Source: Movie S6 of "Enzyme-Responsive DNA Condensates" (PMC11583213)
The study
The authors build cell-free, membrane-less droplets (condensates) from four-armed DNA nanostars. Each nanostar carries a single-stranded anchor strand to which fluorophore-labelled nucleic-acid substrates can hybridise. They then add enzymes that act on these substrates and follow the condensates by microscopy.

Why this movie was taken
It belongs to a set comparing RNA substrates of different lengths (14, 25 and 40 nt). Here the condensate has been loaded with the 25 nt RNA strand and is filmed in the presence of 50 U/mL RNase H, an enzyme that acts on RNA only when it is paired with DNA. Yellow is the fluorescent label on the RNA (Atto 647 is listed for the 25 nt strand elsewhere in the paper). The panels appear to be, left to right, bright-field, epifluorescence and their overlay. The printed clock runs from 0 to 30 min over 31 frames, so about 1 min apart. Scale bar 10 µm. The paper states 30 °C for these experiments.

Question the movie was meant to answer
What happens over time to the RNA signal, and to the condensate itself, when RNase H is present?

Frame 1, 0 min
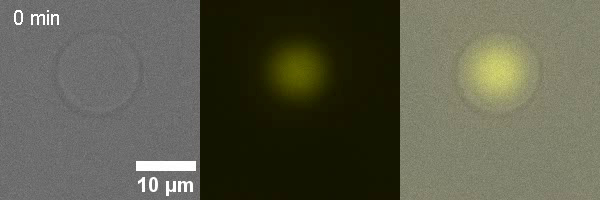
The droplet is a condensate of four-armed DNA nanostars with no membrane. Nanostars can cohere through base-paired sticky ends or through hydrophobic tips such as cholesterol (PMC12591143, PMC13394533), and the background does not say which is used here. Each nanostar also carries a single-stranded DNA anchor, and the labelled 25 nt RNA is held inside by pairing with it. That pairing creates the DNA-RNA hybrid RNase H needs: the enzyme cuts the RNA strand and spares the DNA. Fragments too short to stay paired should fall off and diffuse out with their dye, while the DNA scaffold should survive. The movie therefore tests whether the condensate loses its RNA client without losing itself, and whether the enzyme works throughout the droplet or from the surface inward.

At 0 min the condensate is intact, a smooth round body about 14 µm across, and still holds RNA far above the surrounding solution. The RNA is already confined to a core: its signal falls to half about 4 µm from the centre, under 0.6 of the radius. A uniformly loaded sphere summed through depth would do so near 0.87, and a condensate loaded with the same strand without enzyme does in the companion movie. There RNA also enters rim first, so incomplete loading would leave a poor centre, not a poor rim. RNase H has therefore probably stripped the outer 2 µm or so before this first frame.

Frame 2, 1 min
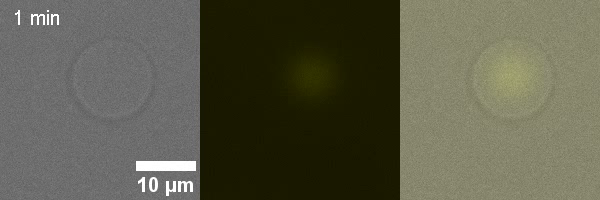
The condensate loses about two thirds of its central RNA signal within this one minute while its DNA body stays whole. This is what RNase H would do if it cut the RNA on the anchors and the short, dye-carrying pieces then let go and diffused out. The outline stays round and tightens slightly, from about 14.4 to 14.2 µm, possibly because losing a charged client lets the swollen network relax.

The remaining RNA is still centred, and its core narrows a little, to half-intensity at about 3.3 µm. An evenly filled core that only shrank from its surface would dim the centre by perhaps a third at most, less than is seen. RNA was therefore probably also lost deep inside, as if the enzyme worked over a broad front rather than at a sharp edge.

Bleaching is an unlikely cause of so large a drop: the same strand without enzyme, filmed each minute for two hours in the companion movie, gains signal and holds it, although exposures may differ and fresh RNA could replace bleached dye there. The surrounding solution brightens as the droplet empties, as it also does in the companion 40 nt movie, which fits released fragments spreading outward.

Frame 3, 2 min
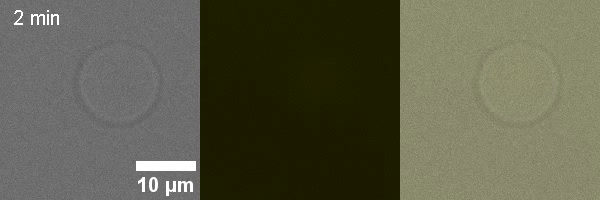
The condensate has now given up nearly all its labelled RNA, only two minutes into the recording. The central glow left at 1 min has faded to a barely detectable haze, about 6% of the central excess at the start. RNase H has therefore probably reached even the deepest anchors, and the cut pieces carrying the dye seem to be leaving freely rather than staying trapped in the DNA network. The haze could be a few uncut hybrids or fragments still on their way out. The solution brightens further over the same minute, as expected if the label is passing into it.

The RNA at the centre was the last to disappear. Together with the narrow core at the start, this fits loss that began at the surface and worked inward, with a front broad enough to thin the core as well.

The nanostar scaffold stays round and sharp-edged, so loss of focus is unlikely to explain the vanished signal, and the enzyme appears to spare the DNA. The body tightens by about another 1%, again alongside the RNA loss, so a small contraction on losing the client is plausible.

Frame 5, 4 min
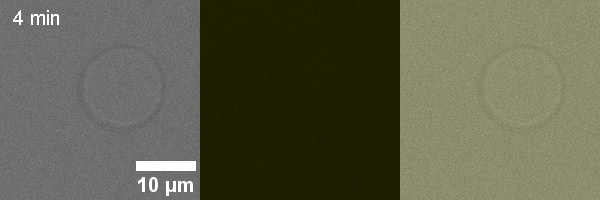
The condensate loses its last detectable RNA. The haze of 2 min shrinks by 3 min to a trace of no more than about 2% of the starting signal, at the limit of the recording, and cannot be told from the solution at 4 min. RNase H has therefore probably run out of hybrid to cut, with any final fragments having diffused away, though a small uncut remainder could lie below what the camera detects. Because the dye no longer accumulates in the droplet, the cut pieces evidently have little affinity for the nanostar network. The solution goes on brightening, but more slowly, as would happen when the supply of released label runs out. The anchors inside are presumably single-stranded again, apart from short stubs that may still be paired.

The DNA body persists without its client, still round. Its contraction slows as well, adding under 1% in two minutes, to about 14.1 µm. The labelled RNA therefore does not seem to be needed for cohesion, which the contacts between nanostars should provide alone, though it may have swollen the network slightly while it was bound.

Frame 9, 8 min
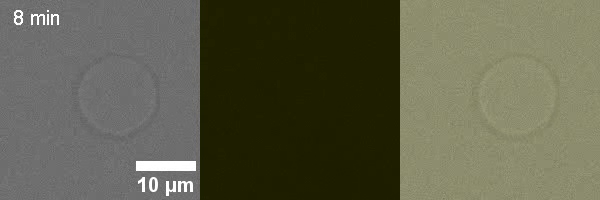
The condensate settles into a stable, RNA-depleted state: no labelled RNA reappears in any frame from 5 to 8 min. Empty anchors could in principle capture fresh strands, so the lack of recovery suggests that little intact RNA is left in solution, or that RNase H cuts any strand that pairs again before it can build up. The solution itself stops brightening and holds level, which fits a release that has finished. Bleached dye would also stay dark, so this plateau alone does not prove cutting.

The nanostar network remains whole and round and finishes its small contraction, ending near 14.0 µm by 7 to 8 min, about 3% narrower than at the start. The contraction was fastest while most RNA was leaving and faded out soon after it was gone, so it more likely reflects a network relaxing without its charged client than DNA being cut, which should carry on. The unchanged cohesion some six minutes after most RNA left strengthens the view that the scaffold does not depend on the client.

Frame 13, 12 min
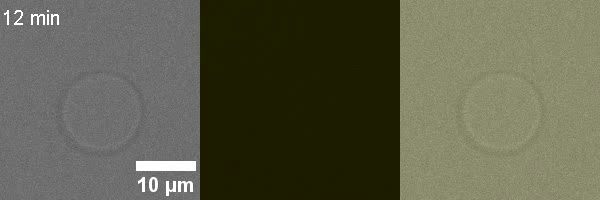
The condensate remains an intact DNA droplet without detectable RNA. From 8 to 12 min no labelled RNA returns above background, so there is still no sign of the anchors refilling. The solution begins to dim slightly, perhaps as released label spreads through the well or bleaches.

The droplet keeps its round outline, and its diameter holds near 14.0 µm to within about half a percent, some ten minutes after most of its client left. The early contraction has therefore stopped. Gradual damage to the DNA arms should instead keep shrinking the body: in other nanostar droplets, enzymes that cut the DNA itself cause continuing shrinkage and internal vacuoles (PMC10275875). Neither is visible here. The round shape alone says little about fluidity, because the condensate in the companion 40 nt movie stays clearly oval for its whole 30 min.

The main change is position, about 4 µm in one direction. Separate condensates in the companion 14 and 40 nt movies follow the same path at the same clock times, so this is movement of the stage or sample holder and tells us nothing about RNase H activity.

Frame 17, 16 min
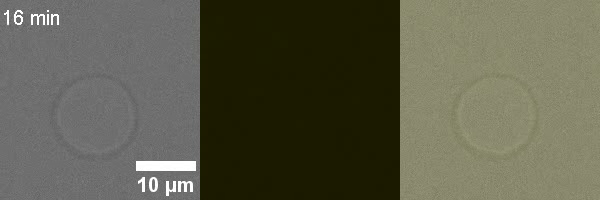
The condensate remains a stable DNA droplet emptied of its client. No labelled RNA rises above background from 12 to 16 min, so the anchors still show no sign of recapturing intact strands.

The nanostar body stays round, near 14.0 µm across, with no further contraction and no visible vacuoles. It has held this size to within about half a percent since 8 min, several times longer than the 2 min or so in which the RNA signal was lost. Cutting of the DNA arms at anything like that pace should have visibly shrunk or dissolved the droplet, so its survival fits RNase H's known selectivity for the RNA strand of a hybrid, though slow damage below the measurable limit remains possible.

The stage movement has slowed to little more than 1 µm over the whole interval, and the droplet's shape and RNA content do not change with it.

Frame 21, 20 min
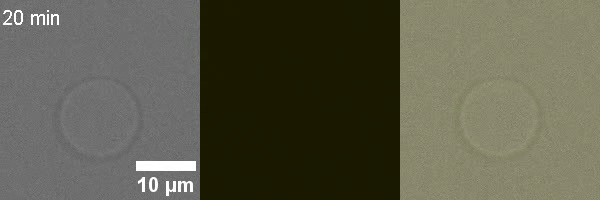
The condensate stays in the same client-free state: no labelled RNA rises above background from 16 to 20 min, and the nanostar body remains round and near 14.0 µm across, with no pits, roughening or shrinkage that I can resolve at its faint edge. By 20 min the DNA scaffold has held this size for about 12 min, since its early contraction ended, so the contacts between nanostars keep it cohesive. Whether they are still exchanging partners cannot be told from a sphere that simply keeps its shape. In related cholesterol-tipped condensates the nanostars do not diffuse internally (PMC9523701).

This longer plateau tightens the limit on any slow damage to the DNA, but it adds nothing about how RNase H moved through the droplet, since the RNA left in the first minutes. It also cannot show whether the enzyme is still active, because no visible hybrid is left to report cutting; adding fresh labelled RNA would test that.

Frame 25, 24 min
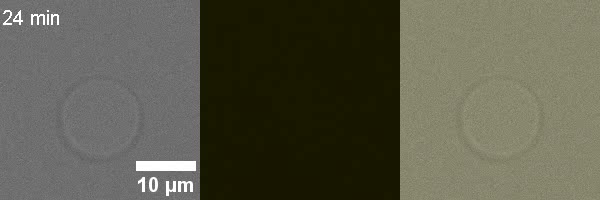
The condensate does not visibly change from 20 to 24 min: the nanostar network stays a smooth, round droplet near 14.0 µm across, and no labelled RNA rises above background inside it. The DNA body has now outlasted its detectable client by about 20 min, so any damage to the scaffold must be very slow compared with the two minutes or so in which the RNA signal was lost.

The droplet's edge contrast, which depends on how much denser in DNA the droplet is than the solution, stays within the range of earlier frames. There is thus no sign that the network is loosening or shedding nanostars, although a small, even loss could escape bright-field. The droplet has also almost stopped moving, at less than 0.5 µm.

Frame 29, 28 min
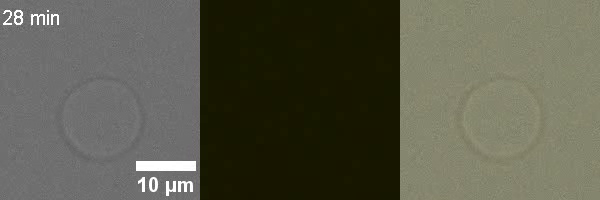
The condensate does not visibly change from 24 to 28 min: the nanostar network remains a smooth droplet near 14.0 µm across, its edge contrast is steady, and no labelled RNA rises above background inside it. This argues against a progressive loss of DNA density.

The droplet has stayed in place to within about 0.5 µm, so the stage movement that carried it earlier has nearly stopped. About 25 min after its detectable client disappeared, the scaffold's persistence still fits RNase H removing the RNA strand while leaving the contacts between nanostars intact. Whether the emptied anchors could still capture fresh RNA remains untested here.

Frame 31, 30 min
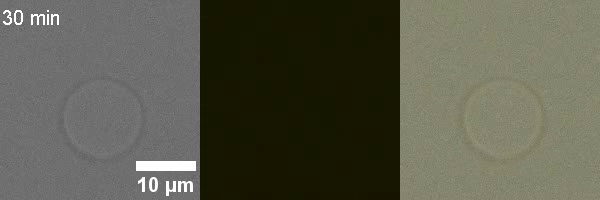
The condensate ends the recording as a cohesive DNA droplet without detectable client. From 28 to 30 min no labelled RNA rises above background, and the nanostar body stays round, near 14.0 µm across and almost stationary, with edge contrast varying no more than between earlier frames.

Over the whole movie, the remaining 25 nt RNA disappears within 2 to 3 min, while its scaffold contracts by about 3% in diameter over the first 7 to 8 min and then holds its size to the end. The most economical explanation is that RNase H entered the droplet, cut the RNA paired with the anchors and let the dye-carrying pieces escape, leaving the contacts between nanostars intact. The loss therefore looks like selective client removal with slight relaxation of the network, rather than droplet dissolution. The narrow RNA core at 0 min suggests that cutting began at the surface before filming, and its rapid dimming suggests that the front was broad. Bleaching is unlikely, since the same strand keeps its signal in the enzyme-free companion movie, but a loaded droplet without enzyme at the same exposure would settle it.

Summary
The condensate is a membrane-less droplet of DNA nanostars, held together by contacts between their arms. The labelled 25 nt RNA is a client, paired with single-stranded DNA anchors, and this pairing makes the hybrid that RNase H recognises. At 0 min the droplet is about 14.4 µm across, with its RNA already confined to a central core. By 1 min about a third of the central signal remains, by 2 min about 6%, by 3 min no more than a trace, and none is detectable from 4 min. The likely sequence is that RNase H enters the droplet and cuts the RNA, and the short dye-carrying pieces unpair and diffuse out; the solution brightens meanwhile. RNA does not visibly accumulate again through 30 min. The DNA body stays smooth and round. It contracts by about 3%, to 14.0 µm, mostly while the RNA is leaving, and from 8 min holds that size. Its drift of several micrometres is stage movement, since companion condensates follow the same path. The droplet therefore loses its client but not its cohesion.

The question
The condensate loses its remaining RNA signal within 2 to 3 min of the first frame, contracts slightly, and then persists without further measurable change to 30 min. The movie answers what happens clearly: the loss shows at 0, 1, 2 and 3 min, the contraction from 0 to 8 min, and the scaffold's survival to 30 min. The time since enzyme addition is not shown, and the narrow starting core suggests that much RNA had already gone. It answers why only partly. Cutting by RNase H, release of the fragments and sparing of the DNA explain the result well, and later work names RNase H as a way to release anchored cargo while leaving the DNA network intact (PMC13394533). In the companion enzyme-free movie the same strand gains and keeps its signal for two hours, which makes bleaching unlikely, though exposures may differ and RNA in solution could replace bleached or unbound strands there. The movie cannot identify the fragments directly. In the companion movies the 14 nt signal is almost gone by 1 min and the 40 nt signal by 3 to 4 min, but droplet size and strand label differ.

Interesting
First, the RNA core at 0 min reaches half-intensity at under 0.6 of the droplet radius, whereas a uniformly loaded sphere, and the enzyme-free droplet, do so near 0.87. Incomplete loading would leave a poor centre instead. RNase H has therefore probably worked inward from the surface before filming. Yet the core dims more than it narrows, so the front is broad. I am confident in the pattern, moderately in the cause. Confocal sections every few seconds, with labelled, catalytically inactive enzyme, would test this.

Second, the solution brightens while the droplet empties, levels off from 5 to 8 min, then fades slowly. The 40 nt movie does much the same, which fits label released by this droplet and probably others nearby, later spreading or bleaching. Confidence is moderate, because lamp or display changes could contribute. Fixed-exposure photometry and gel analysis of the solution would help.

Third, the contraction of about 3% in diameter, near 9% in volume if the shape is kept, accompanies RNA loss. The 40 nt droplet contracts by about 5% as it empties, and the enzyme-free 25 nt droplet swells by about 1% while loading. Bound RNA may swell the network by adding charge and bulk, though temperature or buffer settling could contribute. I am fairly sure of the contraction and guessing its cause. Adding fresh RNA after removing the enzyme would test both reloading and re-swelling.

